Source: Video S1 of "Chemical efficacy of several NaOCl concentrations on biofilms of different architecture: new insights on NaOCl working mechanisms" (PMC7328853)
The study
The authors grow two-species oral biofilms (Streptococcus oralis J22 with Actinomyces naeslundii T14V-J1) of different architecture on saliva-coated hydroxyapatite discs, expose them to buffer or 2, 5 or 10% sodium hypochlorite (NaOCl), and examine the biofilms by imaging and mechanical testing.

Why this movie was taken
It is the buffer control of the flow experiments. A four-day biofilm from a constant-depth film fermenter sits on its disc in a parallel plate flow chamber while buffer without NaOCl enters at 3.33 mL/min, from right to left. One panel, a greyscale cross-section by optical coherence tomography; no stain or fluorescent marker, brightness is the scattered-light signal. Recording lasts 60 s, with playback sped up 2x; the methods state 0.4 image/s, which does not fit the 228 frames in the file, so the frame interval is uncertain. Field of view 4.5 mm; the small scale bars appear to read 100 µm. No clock is printed.

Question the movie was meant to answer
What, if anything, happens to the biofilm and the fluid around it during buffer flow, when and where?

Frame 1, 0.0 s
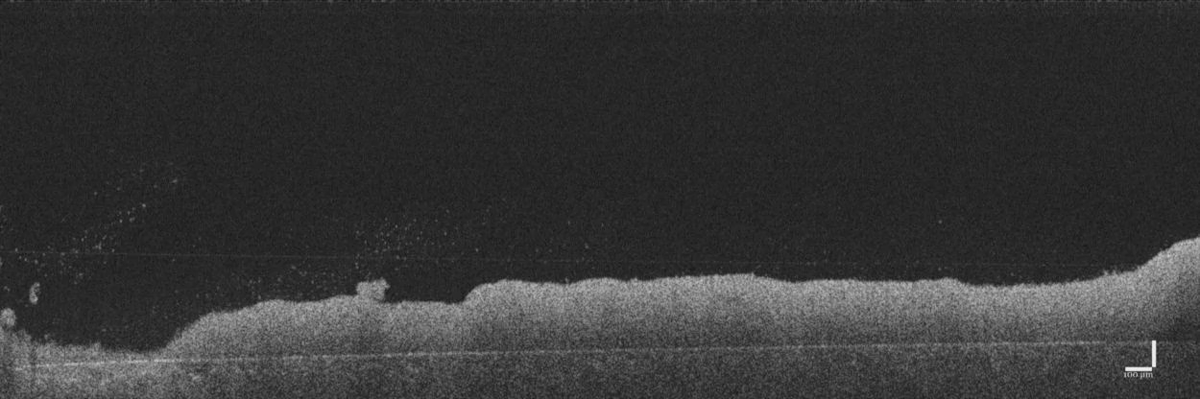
The system is a two-species oral biofilm. From other work, Streptococcus oralis and Actinomyces naeslundii adhere to salivary proteins coating hydroxyapatite, coaggregate through adhesin-receptor pairs, and embed themselves in extracellular polymers. This matrix is viscoelastic, so it can absorb modest shear by deforming, while weakly bound cells or clumps may detach. The fermenter's disc recess sets a thickness near 250 µm and its scraper compacts the growth [PMC7328852]. NaOCl would oxidise cells and matrix, but here buffer supplies flow alone, testing what the biofilm does without that chemistry.

At the start, the biofilm forms a nearly continuous, strongly scattering layer above the thin line that probably marks the disc surface. It is roughly 250 µm thick over much of its length, thicker at the inlet end, and steps down downstream before thinning to a low gap. Signal fades with depth as overlying biomass attenuates the light, so dimmer lower layers need not hold fewer cells. No large internal voids are evident.

A clump about 100 µm wide protrudes from the thinner downstream part, probably a loosely attached aggregate, with smaller clumps farther downstream. Bright fine scatterers hang above it, along the thinner downstream growth and toward the outlet. A much fainter haze covers the thick layer too, reaching about 0.2-0.3 mm above it. Both are probably shed cells or microaggregates, though small bubbles are possible. One frame cannot show whether they are moving or where they originated.

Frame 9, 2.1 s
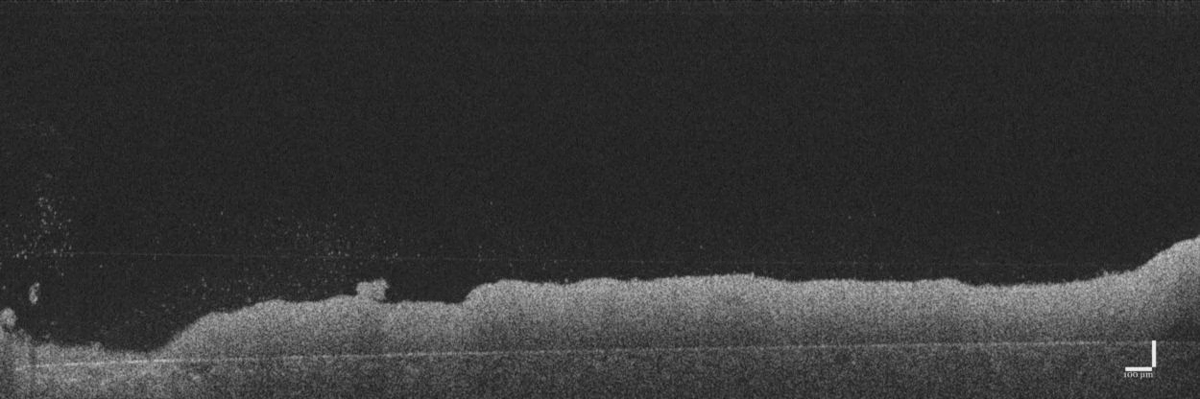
Buffer flow has just started. The suspended scatterers near the outlet hardly move at first, creep toward it by about 1.3 s, then accelerate over the rest of the interval, and those above the clump drift the same way. Scatterers farther from the disc travel farther, so the slanted cloud near the outlet swings upright. This is the shear expected of laminar flow, where fluid slows toward a stationary surface. While the fluid was nearly still, the scatterers did not rise, which favours shed cells or microaggregates over all but very small bubbles. As the flow picks up, the top of the outlet cloud climbs by roughly 0.1 mm, so the buffer itself probably turns away from the disc there, perhaps over something raised beyond the section. The faint haze over the thick layer also begins to clear from the inlet side. All this material was already suspended before the flow picked up, so this is transport of loose material, not newly visible detachment.

The biofilm keeps its thickness and outline, and the protruding clump does not shift or bend. The isolated clump in the downstream gap also stays put, so it is probably anchored outside this optical section. Coaggregation bonds and matrix probably carry this early load without visible deformation.

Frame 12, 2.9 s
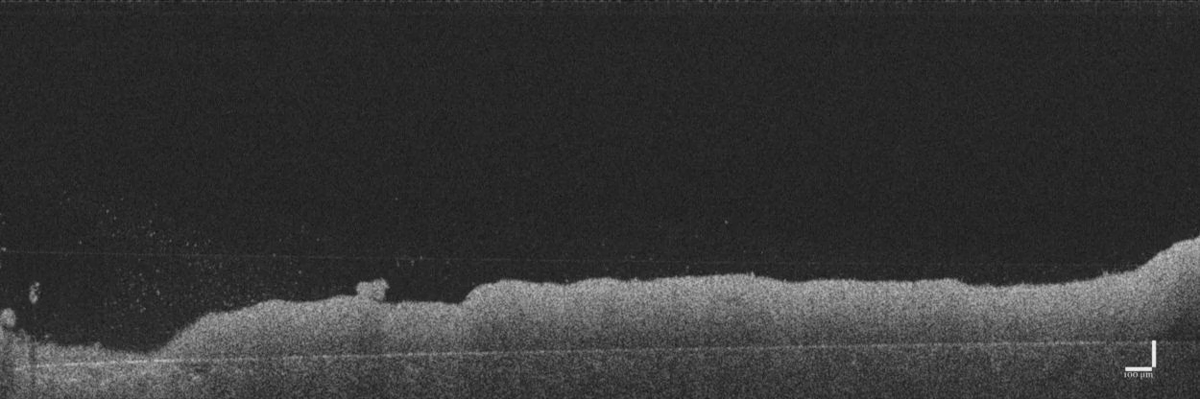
The buffer is now flushing away the loose material suspended before flow began. The cloud near the outlet leaves the imaged section by about 2.6-2.9 s. The scatterers from above the protruding clump follow, the faster ones travelling roughly 0.7 mm to pass over the downstream edge of the thick biofilm. This second cloud stretches as it goes: its upper part runs ahead, while scatterers close to the biofilm and sheltered beyond its sloping edge lag behind. That is the same near-wall shear, probably with slower fluid where the biofilm drops away.

Few bright scatterers replace them, and the faint haze over the thick upstream biofilm is being stripped from the inlet side and from the top down. Its upper part has gone over the upstream half by 2.9 s, leaving a wedge that hugs the surface and thickens downstream. A front of clean buffer would shape a wedge like this as it overran material already suspended. A biofilm steadily shedding haze would keep refilling it, and this is not seen, although single cells could escape detection. The biofilm's outline and thickness hold, and neither the protruding clump nor the isolated one near the outlet moves as the particles pass, so their attachments probably still resist the drag.

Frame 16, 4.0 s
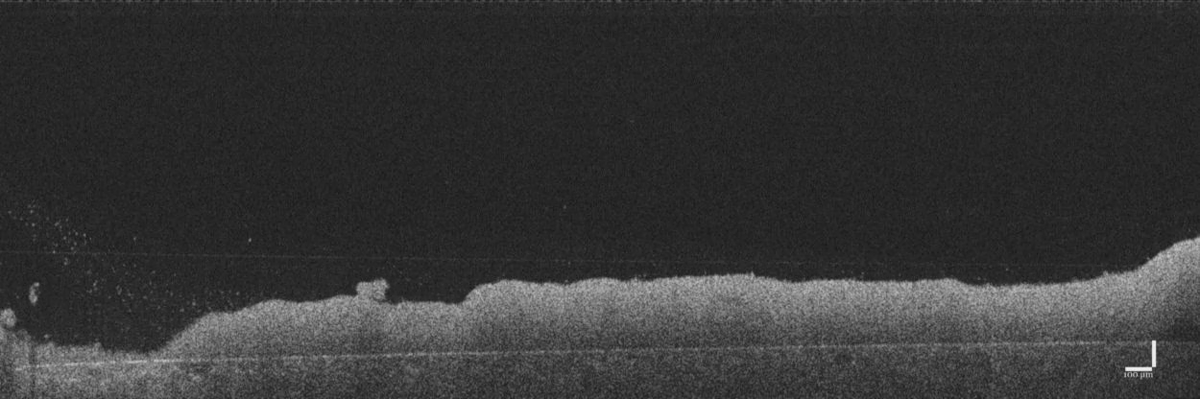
The buffer keeps clearing the second cloud of loose cells or microaggregates past the biofilm's sloping downstream edge, and the cloud is now strongly sheared. Over the thinner growth the flow has not slackened: scatterers about a quarter of a millimetre above the surface still move roughly 0.2 mm between frames. They slow near the outlet, where the channel deepens beyond the slope and the buffer turns away from the disc, so the cloud crowds into a slanting band there. Its upper part is leaving the section by about 4.0 s, while its lower part lingers beside the slope and begins to load the low gap.

Over the thick biofilm, the clearing wedge has descended until only a film of haze within about 100 µm of the surface remains over most of its length. Fluid moves slowest there, so delayed washout explains the film without new release. The surface neither erodes nor bends. The protruding clump holds, and the isolated clump hangs in place while particles pass it. Free material of that size should be carried along, which strengthens the guess that it is tethered out of plane, probably by matrix or filaments.

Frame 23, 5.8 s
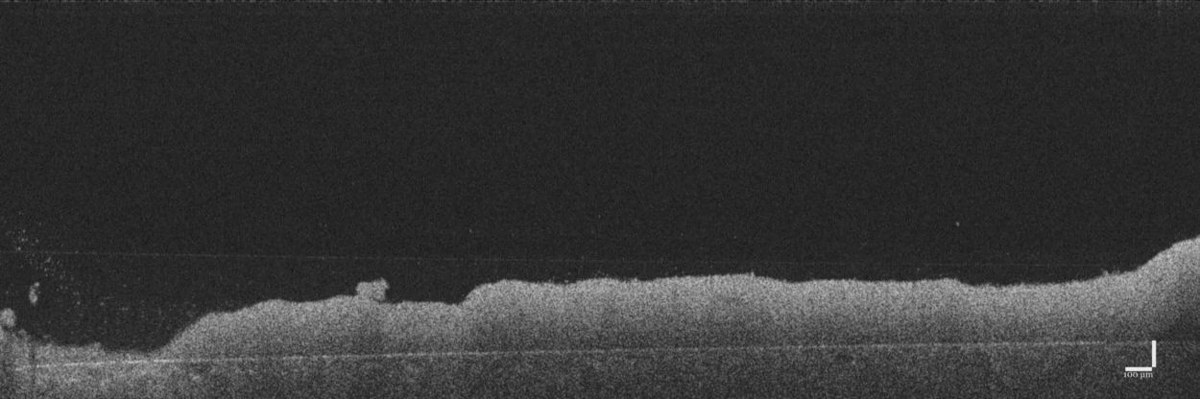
The buffer keeps draining the second cloud of loose material from the top down. The scatterers farthest from the disc cross the outlet edge first, so the highest part of the cloud still in view now lies roughly 80 µm nearer the disc than at 4.2 s. What remains is a slanting tail reaching down into the low gap. The gap itself is still gaining loose material, because scatterers carried off the slope move into fluid that advances only about 20 µm between frames, far slower than the channel above. The slope therefore probably shelters a pocket of slow fluid, and since the material in it still creeps toward the outlet, no reverse swirl is visible. In such a pocket, shed cells or microaggregates would linger without having to be newly released.

Over the thick biofilm, the film of haze keeps thinning and now lies mostly within about 60-100 µm of the surface. The isolated particles that appear upstream are well above it and leave no visible scar, so they were probably carried in with the buffer or shed outside the section. The biofilm's surface and both clumps hold still. Buffer shear is so far removing suspended material, while the cohesive layer shows no visible erosion.

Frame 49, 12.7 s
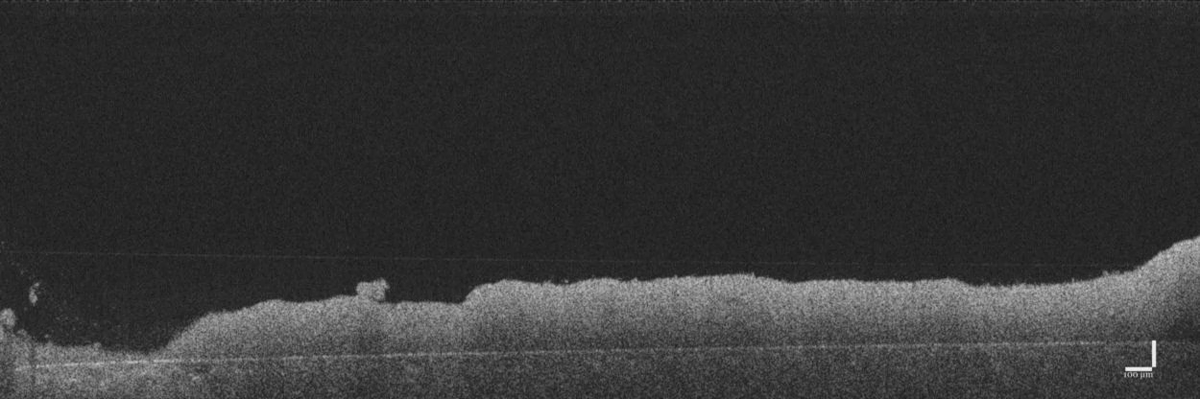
The low gap is now losing loose cells or microaggregates, much more slowly than the open channel cleared. The haze beside the slope has largely gone by about 8.2 s, but deeper in the gap it peaks near 7 s and still keeps roughly 60% of that at 12.7 s. The slanting tail fades and sinks about 50 µm nearer the disc, so that it now runs from the gap close past the isolated clump to the outlet edge. Its highest streamlines empty first because they flow fastest, while the slower ones beneath keep drawing on the sheltered pocket and carry its contents upward, perhaps as buffer passes over the raised growth at the outlet. Slow local shedding could also feed the tail, but the steady decline favours a finite store running out.

The last film of haze over the thick biofilm thins from the inlet end and has mostly washed off by 12.7 s, about the time expected for fluid creeping within 60 µm of the surface. The layer beneath shows no visible erosion or bending, and only rare isolated particles cross high above it. Both clumps stay in place, consistent with bonds and matrix holding against this sustained shear.

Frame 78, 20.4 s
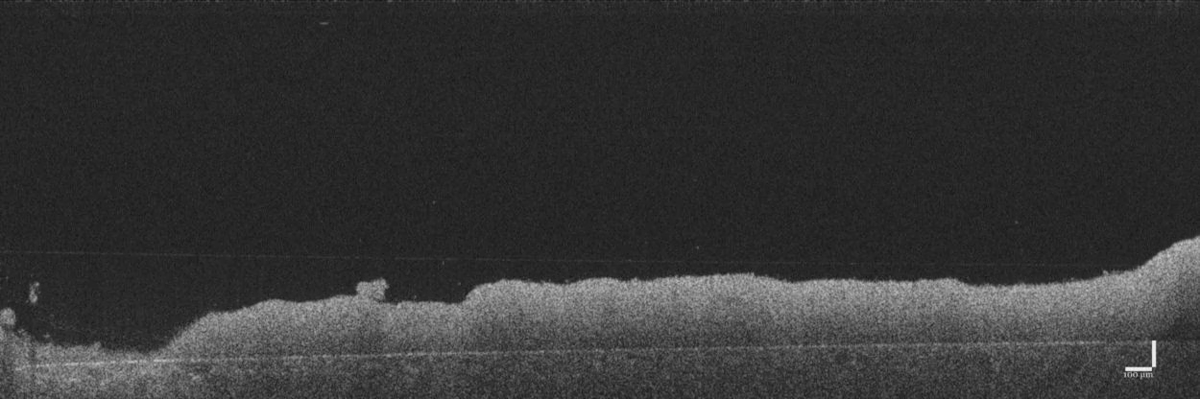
The biofilm is holding steady under sustained buffer shear, and the sheltered gap near the outlet has now lost much of its loose material, its mid-depth haze falling to about a fifth of its peak. What remains just above the floor creeps toward the outlet by only about 7 µm between frames, roughly one-tenth or less of the pace in the channel. At that rate, crossing the half-millimetre gap takes tens of seconds. A sparse trickle of scatterers still leaves by rising from the gap floor past the isolated clump, and some drift slowly along smooth arcs between that clump and the growth at the outlet. Such a long trickle is what slow washout of the last shed cells or microaggregates should give, though it leaves room for slight local shedding.

Elsewhere, only isolated particles cross the channel, and none can be traced to a break in the thick biofilm. Its surface, step and slope keep their shape, and both clumps remain in place. Without NaOCl, adhesion and matrix cohesion are therefore probably strong enough to prevent visible erosion, creep or compaction so far, although individual cells could still be lost unseen.

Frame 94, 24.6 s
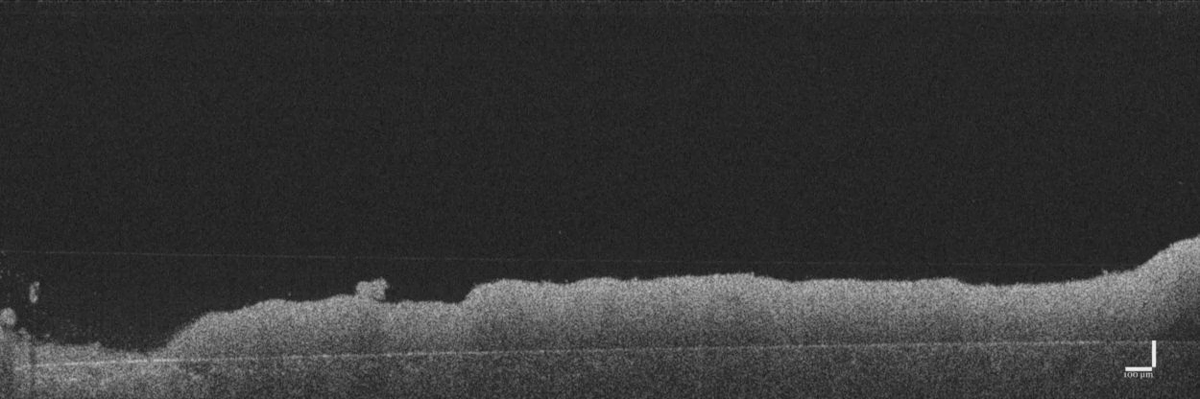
The biofilm does not visibly change over these four seconds. Its most exposed part, the thick mound at the inlet end, should feel relatively strong shear because it narrows the channel, yet it keeps its slope and height. Even a small surface tuft at the mound's downstream foot neither bends nor breaks away. The disc line, the biofilm surface and the clumps all rise together by just over 1 µm, so the disc or its holder is settling slightly, and the layer's thickness stays the same to within about 1 µm. Any elastic give is therefore too small to resolve here, and there is no sign of swelling, compaction or slow viscous creep, consistent with a well-bonded, compact matrix.

Near the outlet, scatterers still pass the isolated clump at a slightly lower average rate than in the previous interval. Material just above the gap floor is still creeping downstream, so slow washout can sustain this trickle, although slight local shedding is not excluded. Rare particles above the mound appear without any break in its surface, so they probably arrived with the buffer. Both clumps remain attached.

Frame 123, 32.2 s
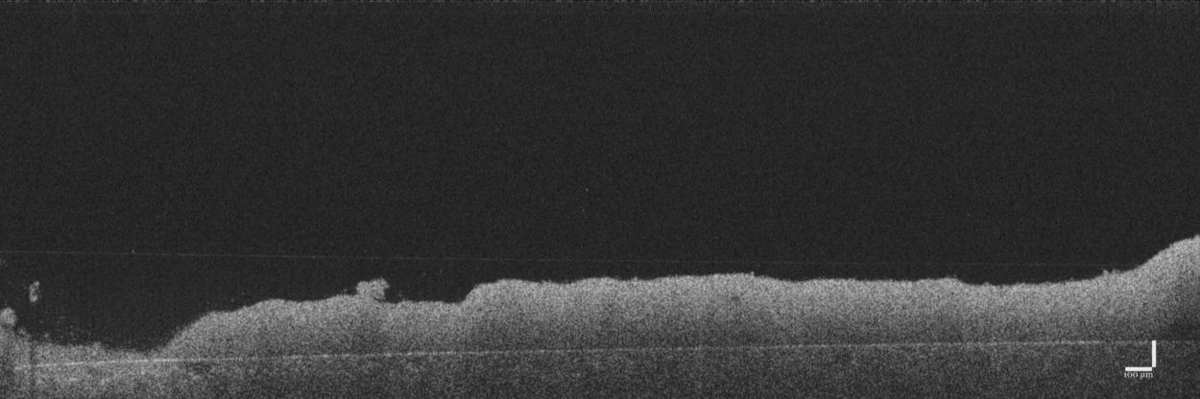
The biofilm stays mechanically stable, with its surface, step and both clumps unchanged over another 7.6 s of buffer flow. The isolated clump near the outlet keeps its orientation as well as its position. A single flexible thread would probably let it swing or turn in the flow, so its out-of-plane attachment is probably broad or stiff.

The low gap still holds sparse scatterers just above its floor, and a few continue to pass the clump toward the outlet. Their number varies from frame to frame, but on average about a fifth fewer leave than in the previous interval, and the haze in the gap also thins a little. The particles near the floor advance only about 4 µm between frames, so a store left from the start can take this long to empty. Very slow near-floor washout is therefore the simplest explanation, though slight shedding from the thin, ragged growth there, or particles entering from outside the section, could add to it. Isolated particles also keep crossing well above the thick biofilm, with no visible break beneath them, so most probably arrive with the buffer.

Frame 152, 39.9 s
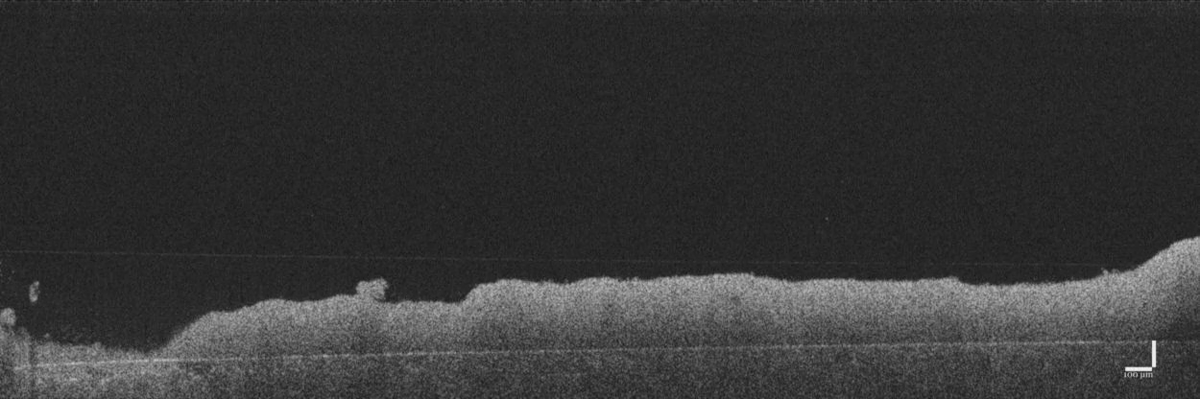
The biofilm continues to withstand buffer shear. Its thick layer, step and inlet mound keep their shape, and neither clump shifts or turns over these 7.7 s. Bonds that yielded slowly under constant load should let the exposed clump lean or slide downstream. It does neither, so any creep is below what this section resolves.

Loose material still leaves near the outlet, beside and above the isolated clump, in a thin supply that keeps falling slowly. Single frames hold anything from one to six scatterers there, no more variation than chance would give, so nothing points to bursts of detachment. In the low gap, a thin haze persists close to the floor and still creeps toward the outlet, so slow fluid probably retains shed cells or microaggregates. A few isolated particles also pass not far above the protruding clump around 33.6-34.9 s, without visible loss from it. Some outlet particles could therefore come from upstream, alongside slow washout or slight local shedding, and the movie does not separate these sources.

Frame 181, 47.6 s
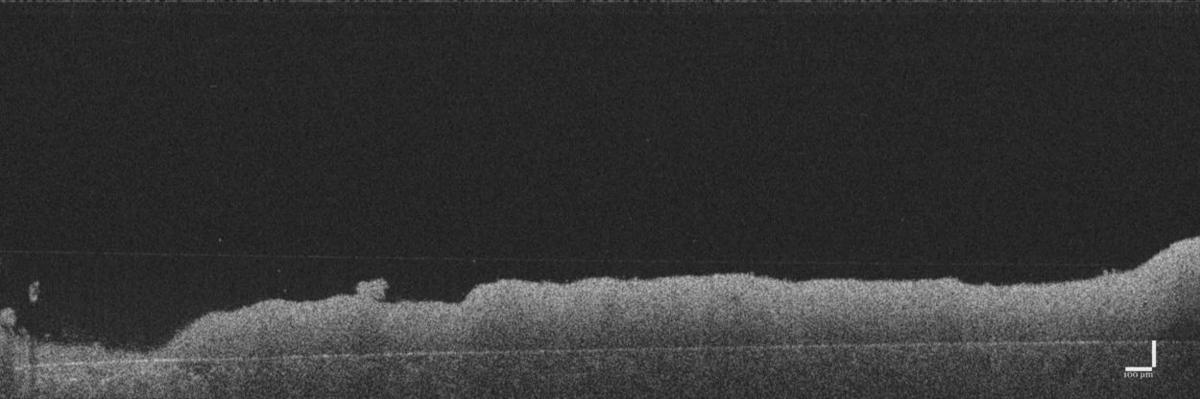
The biofilm still gives way nowhere visibly, but the buffer now carries a larger piece of loose material past it. An aggregate roughly 25 by 50 µm, much bigger than the usual specks, appears faintly about 0.4 mm above the middle of the thick layer at 44.7 s and is plain by 44.9 s. It then crosses toward the outlet, tumbling, at a steady 0.4 mm or so per frame, and has left by 46.3 s. It brightens as it travels, so it probably drifted into the section from one side. In its last visible step it climbs about 90 µm near the outlet, as smaller scatterers have done there, so the buffer probably lifts it. The biofilm beneath shows no matching notch, and the piece is already far above the surface when first seen. It therefore probably detached farther upstream or outside this section, or came in with the buffer. A bubble is possible, but its elongated, turning shape favours a fragment.

Smaller particles also pass, including a few over the downstream part by 47.6 s, while sparse scatterers persist near the floor of the low gap. The step, inlet mound and both clumps keep their shape and place. Rare detachment elsewhere is therefore compatible with a layer that stays cohesive here.

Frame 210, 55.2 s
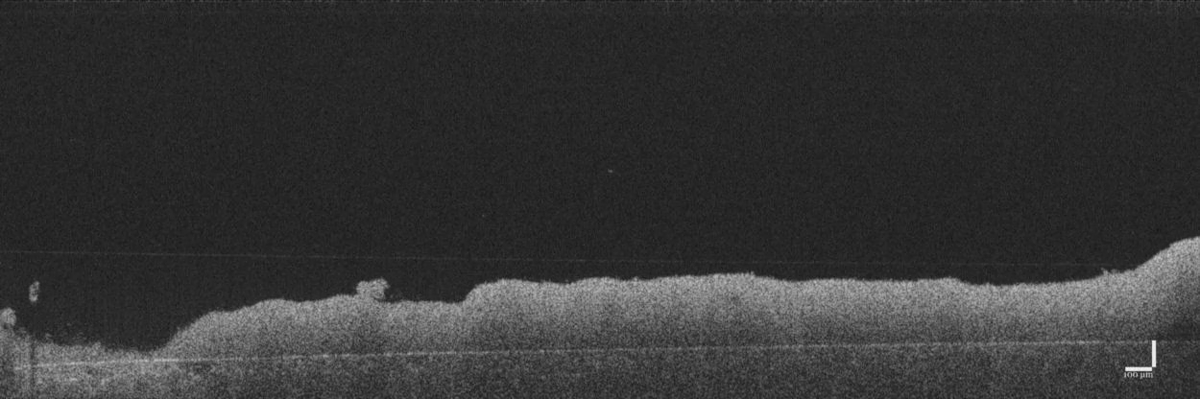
The biofilm still resists buffer flow without visible erosion, bending or creep. Its step, slope and inlet mound match those at 47.6 s, and neither clump leans, turns or slips. Particles move faster with height by roughly 4 µm per second for each micrometre above the layer, taking the times as labelled, so the shear stress on the surface is probably only a few millipascals. Adhesion and matrix cohesion probably carry such a load well below what would make the layer yield.

Loose material is now very sparse. A few particles pass near the isolated clump and the outlet edge around 50-51 s, but almost none are there by 53.9-55.2 s. Others cross far above the biofilm, including small aggregates at 53.9 and 55.2 s, with no matching break beneath them, so these probably come from upstream or outside the section.

In the low gap, a small tuft on the ragged growth holds still, while fainter specks just above the floor still creep downstream by about 4 µm between frames. Part of the remaining haze is therefore free material in slow fluid rather than attached growth.

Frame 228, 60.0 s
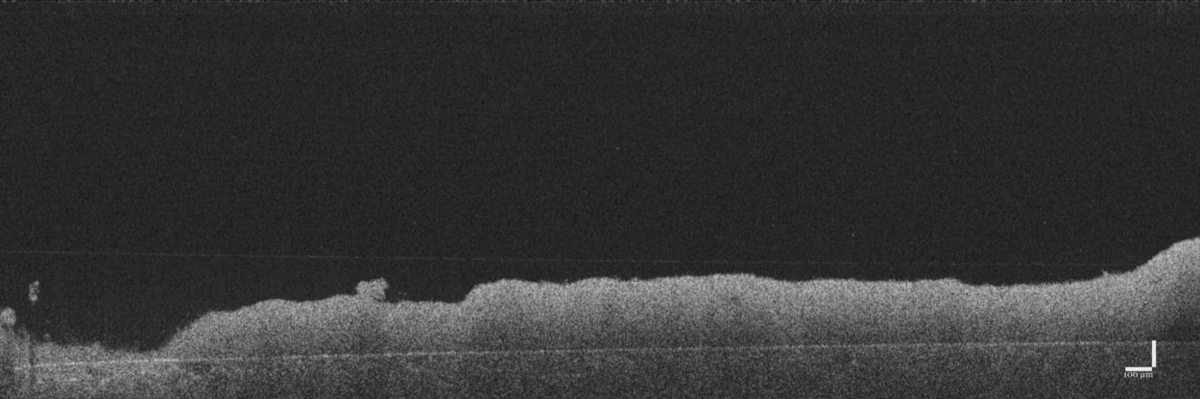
The biofilm ends a minute of buffer flow without visible erosion, bending or creep. Its step, slope and inlet mound hold their shape to 60.0 s, and the protruding clump neither leans nor slips. The tuft at the mound's foot looks slightly lower in the last frame, but by no more than its frame-to-frame flicker, so I do not read this as loss. The isolated clump keeps its place, so its out-of-plane tether still holds.

Isolated particles keep passing high over the layer, including a small aggregate at 57.6 s and a few specks at 60.0 s, with no break beneath them. A few specks lie just below the isolated clump at 60.0 s, so the outlet trickle has not fully stopped.

Buffer shear therefore mainly clears loose material, quickly from the open channel and slowly from the sheltered gap. Adhesion and matrix cohesion probably hold the rest, although single-cell loss or changes outside this section would go unseen.

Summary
*Streptococcus oralis* and *Actinomyces naeslundii* form a cohesive layer roughly 250 µm thick over much of its length. From other work, salivary-protein adhesion, coaggregation and extracellular matrix hold such biofilms together. Here buffer supplies shear without NaOCl. At 0.0 s, loose material, probably shed cells or microaggregates, already hangs over the whole biofilm: bright scatterers above the thinner growth and near the outlet, and a faint haze up to about 0.3 mm above the thick layer. It creeps toward the outlet by about 1.3 s, then accelerates, moving faster farther from the disc. The outlet cloud leaves by 2.6-2.9 s and the second cloud is leaving by 4.0 s. The haze over the thick layer clears from the inlet side and from the top down, mostly by 12.7 s. The low gap first gains material, peaks near 7 s, then empties slowly; a dwindling trickle lasts to 60.0 s, probably slow washout, with slight shedding or incoming particles possible. Throughout, the layer shows no visible erosion, bending or creep, and both clumps stay put. Adhesion and matrix cohesion are probably carrying a load below yield.

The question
During buffer flow, the fluid changes and the biofilm visibly does not. Loose material clears from the open channel mainly within the first 6 s, from the surface of the thick layer by about 13-16 s, and from the sheltered gap over most of the minute. Comparing 0.0, 4.0 and 20.4 s shows the clearance; comparing 0.0, 20.4, 39.9 and 60.0 s shows the stable step, mound and clumps. Disc and biofilm rise together by about 3 µm between roughly 16 and 27 s, so thickness is unchanged to within about 1 µm. The movie answers clearly for gross structure in this section, but only partly for detachment: single-cell loss, out-of-plane changes, viability and the particles' origin remain unseen. The uncertain frame interval makes times, speeds and the few-millipascal shear stress provisional. The paper's NaOCl movies look different: the layer thins with 2% and 10%, and with 10% shadow-casting bubbles form. In related flow experiments, stronger NaOCl likewise removed more biofilm and made more bubbles [PMC9325035].

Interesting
First, the isolated clump near the outlet holds its place and orientation while particles pass. It is probably attached outside this section by a broad or stiff bridge (fairly confident). Volumetric tomography would reveal the bridge; stepped flow could measure its strength.

Second, the downstream gap is a slow pocket: material near its floor advances only about 4-7 µm per frame, against 0.2-0.4 mm higher in the channel. It retains cells and could slow delivery of disinfectant (fairly confident for the slow flow, less for the delivery). Tracer beads, flow modelling and dye washout would test this.

Third, a haze of loose material covers the biofilm before flow and is not renewed once washed away. It probably came from weakly held surface cells released during handling or filling, and the brightest part lies over the thinner downstream growth, where cohesion may be weaker (low confidence). The outlet cloud initially leans upstream with height, so an earlier backward movement of fluid may have placed some of it. Recording the filling step, repeating with discs reversed, and testing local cohesion by microindentation would help.

